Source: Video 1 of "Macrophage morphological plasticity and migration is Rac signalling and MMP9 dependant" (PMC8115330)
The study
The authors film macrophages in living zebrafish embryos, in the aorta-gonad-mesonephros (AGM), the trunk region between the dorsal aorta and the posterior cardinal vein. They examine macrophage shape and movement there, and in other movies test inhibitors of Rac or of matrix metalloproteinases.

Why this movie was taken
It is part of the basic description of these macrophages, with no inhibitor mentioned. The embryo is Tg(mpeg1:mCherry), about 46 hours after fertilisation; mCherry labels macrophages (the methods describe a membrane-marking version). Single panel, lateral view, rostral to the left according to the methods. Each frame is a colour-coded depth projection of a confocal stack (1 µm z-steps, 40x water objective, 28 °C): colour indicates depth in z, not different markers or cell types. No colour key is printed in the frames, so which colour is shallow or deep is not known here. Vessels are not labelled. One stack per minute for 60 min; printed clock in hours:minutes, 00:00 to 00:59. Scale bar 30 µm.

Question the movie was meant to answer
How do individual macrophages in the AGM behave over an hour, in shape, position and depth?

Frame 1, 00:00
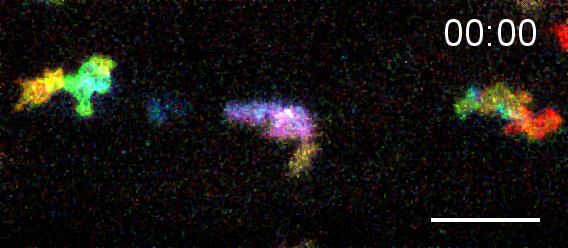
Macrophages patrol the AGM, the narrow strip of tissue between the dorsal aorta and the posterior cardinal vein. At this age, haematopoietic stem cells are known to emerge from the aortic floor here and move through this tissue toward the vein. Other work shows that macrophages crawl by Rac-driven actin protrusion at the front and actomyosin contraction behind, and that they can use matrix metalloproteinases to loosen the matrix. No inhibitor is mentioned here, so the hour should show their ordinary behaviour: how they change shape, whether they travel, and whether they shift in depth.

Three main mCherry-positive macrophages, or small groups, are spaced along the trunk axis, each roughly 25–30 µm long and irregular, as expected of cells probing tight spaces. The middle one has a long body directed rostrally and an arm bent sharply aside at a different depth, so it probably threads between vessels or stromal cells that are unlabelled here. The rostral one consists of two lobes at different depths joined by a narrow bridge, and the caudal one also spans several depths; either could be two touching cells. A faint patch between the rostral and middle cells may be a thin process or another cell. One frame cannot show which way any of them is moving.

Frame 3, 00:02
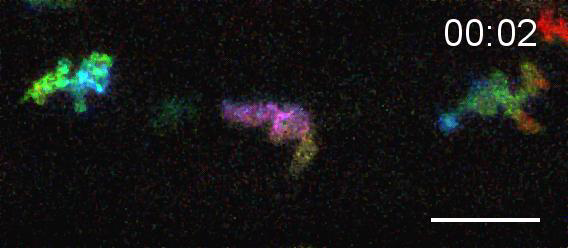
The caudal macrophage is remodelling fast and shifting rostrally. Within two minutes it pushes out a narrow rostral process with a bulbous tip, roughly 5 µm beyond its old edge, while its bulky caudal lobe shrinks and the caudal end becomes two diverging arms. The new tip lies at a different depth from those arms, so the cell is reaching through the tissue in z as well as along the trunk. Actin polymerisation probably drives the front while myosin contraction draws in the rear, with the forked end exploring alternative gaps or still attached there. Its continuous outline slightly favours one cell over two.

The rostral macrophage draws in its rostral end slightly. The middle cell keeps its place and its bent arm, which argues that the neighbours' changes of outline are not sideways drift of the sample. Depth is less clear: all three cells shift along the depth scale in the same direction within these two minutes, so part of that change may be the sample moving in z. Another macrophage edges into view caudally. Neighbours in the same tissue are thus changing shape independently.

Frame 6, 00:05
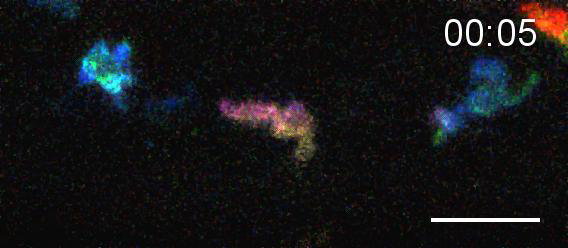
The rostral macrophage withdraws its extended rostral end and gathers into one compact body. By 00:03 the rostral lobe has thinned to a stalk with a small tip. By 00:04 that tip is gone and a blunt process reaches out on the opposite, caudal side; a minute later several short lobes ring the cell. Its rostral edge has pulled back about 15 µm while its caudal edge gains only about 5, so this is mostly contraction, probably by actomyosin, with new protrusions testing other directions. The merged lobes favour a single cell.

The caudal macrophage loses one rear arm and its rostral tip divides, but it gains little ground. The middle cell stays anchored and shortens its bent arm slightly, while the macrophage at the caudal edge extends farther into view.

The depth code keeps shifting the same way in nearly every cell, so sample drift in z, not migration, probably explains much of it.

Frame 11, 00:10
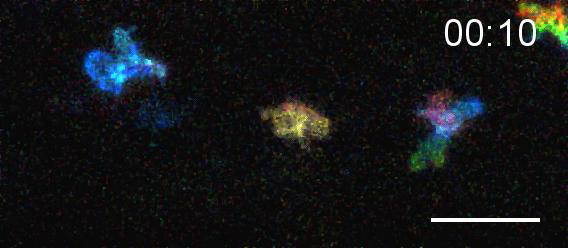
The middle macrophage now gives up its anchored shape and contracts into a compact body, probably by actomyosin. Its rostral end retracts steadily by about 12 µm and its bent arm is drawn in by 00:08, while the caudal edge gains only about 4 µm. It ends mostly at the depth its arm already occupied, but most of the body reaches that depth by 00:06, before the main shortening, and the neighbours shift the same way until then. The depth change is therefore probably largely z-drift, while the shortening is the cell's own.

The caudal macrophage seems to pour through a gap. Its narrow waist stays fixed while the caudal lobe shrinks by about 15 µm and a new rostral foot swells on the other side, first branching and then broadening. A third lobe grows beside the waist, at yet another depth. A stationary constriction suggests a pore between unlabelled cells or matrix, and the continuous transfer further supports one cell.

The rostral macrophage extends a rostral process at 00:07, abandons it within about two minutes, then sends a branch roughly 9 µm caudally while its rounded rostral lobe holds still. It is probing without committing to a direction.

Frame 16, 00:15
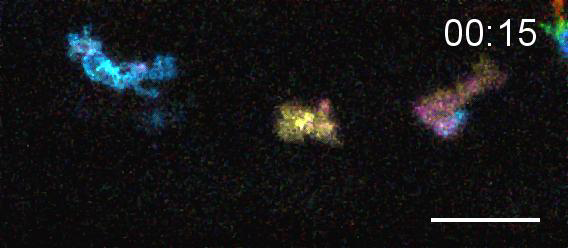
The caudal macrophage reverses direction. It empties the rostral foot it had just filled: the foot narrows by 00:12 and is gone by 00:14, while the lobe beside the waist lengthens caudally into an arm, its tip advancing about 15 µm. A second caudal arm, at another depth, re-extends until 00:14 and then mostly retracts, as if competing protrusions were sharing one pool of membrane and actin until one dominates. My earlier "pouring through a gap" was therefore a reversible probe rather than a committed passage, and the gap remains a guess.

The rostral macrophage draws in its side lobe, spreads its caudal process, then at 00:14 abruptly pushes a rostral process from the rounded lobe that had held still. Extended at both ends, it spans about 30 µm without clear net travel.

The middle macrophage stays compact, shifting only a few micrometres caudally before a small bud appears. The rostral cell, which lies midway along the depth scale where a shift would show, keeps a nearly constant depth. That argues against z-drift now, so the caudal cell's depth changes probably reflect real redistribution.

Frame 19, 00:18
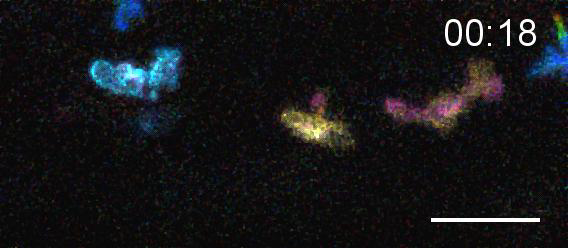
The caudal macrophage swings back rostrally, so its reversal was not a commitment either. It withdraws the lobe beside its waist, which lay at another depth, while a rostral process advances about 8 µm in two bursts, by 00:16 and again by 00:18. Its caudal arm stays put and thickens, so the cell stretches between two ends instead of travelling. The arm is probably still adherent while actin assembly pushes the opposite front.

The rostral macrophage does the opposite: it abandons the process it had just sent out, and its rostral edge draws back about 6 µm into a smooth, rounded lobe. The caudal lobe swells but gains little ground, suggesting contraction moves contents and membrane inward. Its depth holds steady, arguing against z-drift.

The middle macrophage narrows and lengthens a few micrometres caudally, while its bud persists as a stalked knob at another depth. The bud is therefore a real reach in z from a body that stays where it was.

Another macrophage enters beside the rostral cell, and the one at the caudal border sends a broad process rostrally.

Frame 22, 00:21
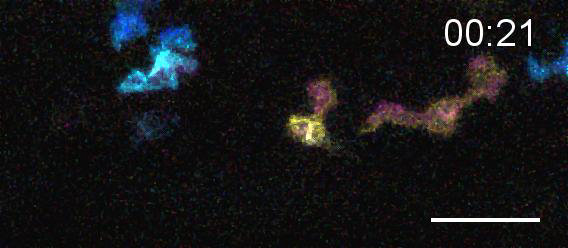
The middle macrophage is moving its mass into the small bud. The knob swells minute by minute into a lobe about 8 µm across, still joined by a stalk at another depth, while the main body keeps its rostral edge and draws in its caudal end, shrinking from about 20 to 11 µm, mostly after 00:20. Contraction probably pushes cytoplasm through the stalk, so the bud is now a candidate leading end.

The rostral macrophage finally shifts as a whole. Its rostral lobe, reshaped but little displaced until 00:20, retracts about 6 µm in one minute, while the caudal side advances about 5 µm and a lobe appears at another depth. That suggests a late rear release, though the lobe could belong to a neighbour.

The caudal macrophage keeps its caudal hold, where a brief fork closes again, and sends a thin rostral tip about 7 µm forward, mostly in the last minute. Now about 40 µm long, it nears the middle cell, but no contact is visible.

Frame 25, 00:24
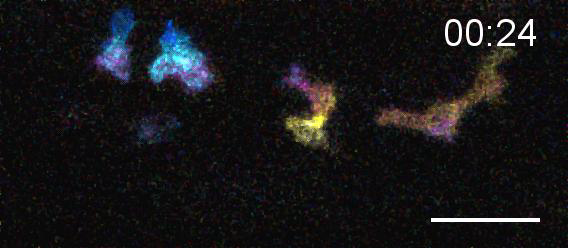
The rostral macrophage follows its late rear release with a clear step caudally. Its rostral tail draws in about 8 µm by 00:23, then holds, while from 00:23 a broad lobe swells caudally at another depth and carries that edge about 4 µm forward. The piece I had considered possibly a neighbour's now merges with this body, favouring one cell. The macrophage rostral to it advances about 9 µm farther into view by 00:23, then widens its foot at a new depth as its trailing part narrows, probably as cytoplasm flows forward.

The middle macrophage's bud sends out a rostral process, about 6 µm within one minute, and its stalk thickens. The main body stays put, so the cell curves, perhaps around an unlabelled obstacle.

The caudal macrophage draws its rostral tip back about 4 µm, away from the middle cell, while its caudal lobe stretches into a longer arm. The macrophage at the caudal border withdraws from view.

The cells' depths change differently, arguing against uniform z-drift.

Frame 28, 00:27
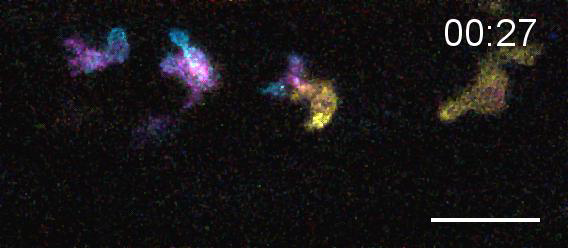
The caudal macrophage now gives up its rostral reach and gathers around its caudal hold. Its rostral end withdraws about 17 µm, roughly half of that in the first minute, while the body thickens and its caudal arm stretches a few micrometres. Contraction probably draws the failed front toward the still-adherent end, ending the approach to the middle cell.

The middle macrophage's bud forks: one branch persists while another extends about 7 µm rostrally at a distinctly different depth. The main body loses its rostral lobe and its mass collects around the bend, supporting flow toward the bud.

The rostralmost macrophage sends its foot rostrally about 8 µm, mostly within a minute, as its trailing part shortens, giving an L-shape consistent with turning. Its neighbour tapers behind into a stalked knob and extends a thin process on the opposite side by 00:27. Both cells shift similarly in depth, so some z-drift is possible, but the middle cell's new branch does not follow that shift.

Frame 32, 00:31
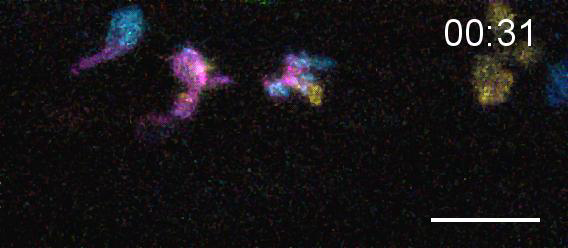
The middle macrophage largely completes the move through its stalk. Its old main body shrinks from about 13 µm to a 5 µm knob while lobes swell on the bud side at different depths, and in the last minute a new process reaches caudally. This supports the bud as the new centre, though it still probes several ways; actomyosin probably squeezes contents forward as the rear empties.

The rostralmost macrophage reverses. Its rostral foot drains to a thin tail about 15 µm long, mostly in the last minute, while the part I had called trailing swells at its own depth; the foot was a probe, not a turn.

Its neighbour spreads its knob until 00:29, then withdraws it by 00:31 while the opposite process fills into a bulb. From 00:28 that process meets the faint patch in projection at a similar depth, so the patch may be its dim extension or a second macrophage that it touches. A thin new process, about 6 µm long, also points caudally toward the middle cell.

The caudal macrophage retracts its rostral arm another 9 µm, mostly after 00:30. Another macrophage enters caudally at a different depth.

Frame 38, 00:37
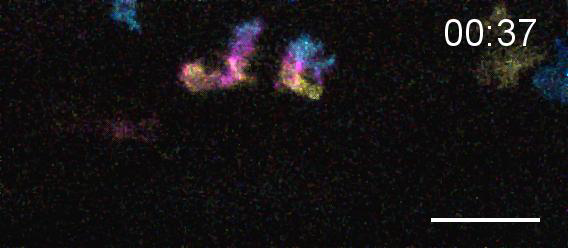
The rostral macrophage turns around. The bulb it had sent toward the faint patch shrinks to a stalked remnant and is gone by 00:36, while the thin caudal process lengthens until its tip lies within about 1–3 µm of the middle cell's rostral lobes, at a similar depth, by 00:34. Instead of continuing, it bends sharply and climbs about 15 µm, fastest after 00:35, and the lobes facing it are withdrawn by 00:36. Mutual turning away resembles the repulsion that fly haemocytes show on collision (PMC4398973), but no contact is seen, and the nearly fixed elbow could equally mark an unlabelled obstacle. At 00:37 the old body is smaller and the new arm thicker, suggesting that contents flow forward as the rear empties. Tip and body shift to opposite depths, which simple z-drift cannot explain. The faint patch persists after the bulb withdraws, so it is probably a separate cell.

The middle macrophage broadens its caudal process at another depth and keeps its old knob in place; the bud side reorganises rather than leads.

The rostralmost macrophage withdraws its tail within two minutes and mostly leaves view by 00:35, then extends partly back. The caudal macrophage draws in one lobe and spreads toward the incoming neighbour, but their depths differ, so contact is not shown.

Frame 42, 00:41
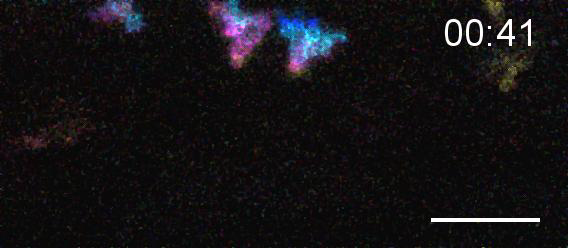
The rostral macrophage completes its turn and leaves its old position. Its former body drains past the elbow in a steady retraction of about 12 µm by 00:40, while the climbing arm widens and reaches beyond the view, so contraction is probably driving contents into the new front. A small caudal knob at the elbow disappears by 00:39.

The middle macrophage also moves across the trunk axis, drawing in its old knob and lower edge by about 6 µm as its mass gathers at a new depth. It then sends a short caudal process in the last minute. The gap between the two cells closes from about 4 µm at 00:38 until their upper corners meet in projection at 00:41. Those corners differ in depth, so the cells may be passing over one another rather than touching.

The faint patch travels nearly 20 µm rostrally, mostly by 00:39, and does not share the other cells' displacement across the trunk, so it is probably a separate motile cell and sideways drift explains little. The caudal macrophage narrows and dims as its caudal neighbour leaves view. It lies at one end of the depth scale reached by these cells, so it may be slipping out of the imaged volume. The rostralmost macrophage extends a rostral lobe at a new depth.

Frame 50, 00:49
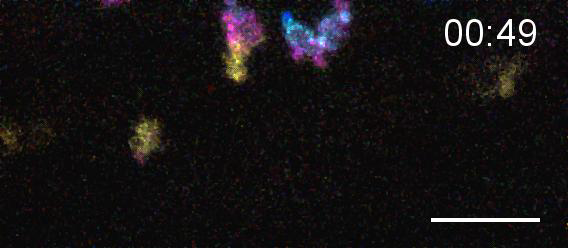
The rostral macrophage reopens its route instead of leaving for good. It draws its ventral tip in slightly by 00:45, then pushes a broad process about 6 µm ventrally by 00:48, at a depth distinct from the body. Rear tension probably relaxed there and let actin assembly restart.

The middle macrophage redirects too. It keeps its foot at another depth until 00:46, loses it by 00:48, and raises a caudal arm instead, becoming V-shaped, perhaps around an unlabelled obstacle. The two cells' outlines stay joined at their upper corners until 00:46 and part by 00:47, with a gap of about 3–5 µm at 00:48. They faced each other for about six minutes without either spreading over the other in projection; as their facing edges differ in depth, real contact remains unproven.

A macrophage, or part of one, appears ventral to the others as a speck at 00:46 and is a 10 µm lobed body by 00:48. With no visible link to any neighbour, and lying at the same end of the depth scale as the fading caudal cell, it probably came in from beyond the imaged depth.

The faint cell continues rostrally and the rostralmost almost leaves view. The caudal cell's unchanging depth says little about drift, because it already sits at the end of the scale.

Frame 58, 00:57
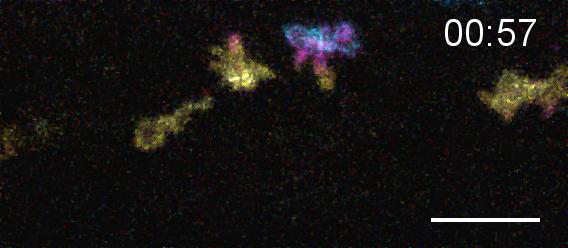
The rostral macrophage now commits its mass to the ventral process. The ventral edge gains only about 2 µm, but from 00:54 the foot widens to roughly 18 µm as the dorsal body empties to a small knob. A caudal point on that body meets the middle cell in projection at 00:52–00:53, again with different depths on the two sides, then withdraws by 00:55. The dorsal remnant keeps its depth, so cytoplasm is probably being squeezed into another plane, rather than the sample drifting.

The middle macrophage draws in its raised arms, mostly after 00:54, flattening into a bar while a ventral process extends about 6 µm into the depth its neighbour's foot occupies.

The ventral macrophage holds its rostral end, a rounded body with a dark centre that is probably the nucleus, and sends a slender process toward the rostral cell. By 00:56 the tip is about 3 µm from that cell's foot at a similar depth, the closest approach, and no contact follows.

The caudal macrophage brightens and enlarges, probably re-entering the imaged volume. By 00:55 it appears continuous with material at the caudal border, either its own arm or a touching neighbour.

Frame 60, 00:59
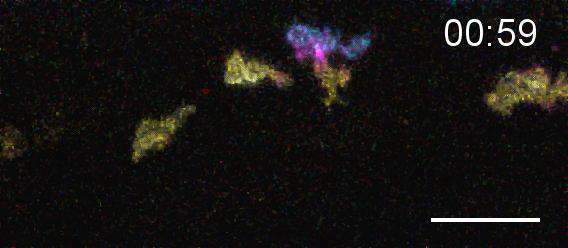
The rostral macrophage finishes emptying its dorsal end and turns caudally. Its dorsal knob survives until 00:58, then disappears by 00:59 as the rostral edge draws in about 4 µm and the caudal point advances roughly 5 µm, its tip at a new depth. This supports rear contraction coupled to a new actin-driven front; a gap of a few micrometres to the middle cell remains.

The middle macrophage drives its ventral process about 5 µm farther, mostly by 00:58, then widens and branches it. The stalk brightens while the dorsal bar thins between two lobes, so cytoplasm and membrane are probably being fed into the process. The dorsal body keeps its own depth, arguing against z-drift.

The ventral macrophage withdraws its slender process about 5 µm and pushes a short point the opposite way, making its approach another reversible probe. The caudal cell changes little.

Over the hour, these macrophages repeatedly probed, retracted and redirected, yet the rostral one ends about 50 µm caudal of its start and the middle one about 20 µm from its own, while the caudal one ends within 10 µm.

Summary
AGM macrophages move by extending a process, shifting their contents into it and withdrawing the other end; here they often abandoned the attempt. Actin protrusion and actomyosin contraction probably drive this, as known elsewhere; neither is labelled. Early on, the rostral macrophage contracted (00:03–00:05), while the caudal one filled a rostral foot by 00:10 and emptied it by 00:14. The middle macrophage fed its mass through a stalk into a bud (00:18–00:31), then reorganised. The rostral macrophage released its rear around 00:21, turned beside the middle cell (00:31–00:41), reversed, and moved into a ventral foot by 00:59.

If I followed identities correctly, the rostral macrophage ended about 50 µm caudal of its start and the middle one about 20 µm away, whereas the caudal cell wandered and returned to within 10 µm. Reversals coexisted with net movement, at least in the rostral cell. Directions called dorsal or ventral assume dorsal is up, as in a companion movie that marks the aorta above the vein.

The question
This movie answers it partly. Shape is clearest: every well-followed macrophage changes form within minutes, between compact, forked, bent and stretched (00:00, 00:15, 00:24). Position varies by cell: the rostral one relocates, the middle one shifts less, the caudal one mostly oscillates (00:00, 00:24, 00:41, 00:59). Single cells span several depths, clearest in the middle cell at 00:24 and 00:59. Absolute depth change is unresolved without a colour key. In the first six minutes nearly all cells shift the same way, which suggests z-drift. Later shifts differ between cells: from 00:24 to 00:33 the rostral cells and the middle cell's bud change in opposite directions. The caudal cell spends the second half at one end of the depth scale, where further change would not show. Sideways drift explains little around 00:41, because the faint cell does not share the displacement. Cells leave view, identities are inferred, and unlabelled vessels prevent relating paths to anatomy.

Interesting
First, macrophages pass mass through lasting narrow necks or bends (caudal 00:05–00:10, middle 00:18–00:31, rostral 00:33–00:40). These may mark tissue pores, or simply internal cell organisation. The transfer is fairly certain, the pores a guess. Nuclear, vessel and matrix labels would test this.

Second, encounters were brief and followed by separation. The rostral process met the faint cell in projection at similar depth (00:28–00:32), then withdrew. It came within about 1–3 µm of the middle cell (00:34), and then turned as the facing lobes retracted. The same two cells met in projection at different depths (00:41–00:46, 00:52–00:53) and parted each time. The caudal cell stopped about 5 µm from the middle one (00:21), the ventral cell about 3 µm from the rostral one (00:56). Fly haemocytes repel each other on contact (PMC4398973); here repulsion, chance and obstacles all fit, and confidence is low. Full z-stacks at higher speed, with encounter rates compared with randomised tracks, could separate them.

Third, neighbours differ in travel: the rostral cell moves caudally, the faint patch, probably a cell, moves rostrally, and the caudal one stays local. This could reflect local cues or different macrophage states. The difference is moderately sure, its cause unknown. Tracking many cells against vessel landmarks, with photoconversion to secure identity, would test it.

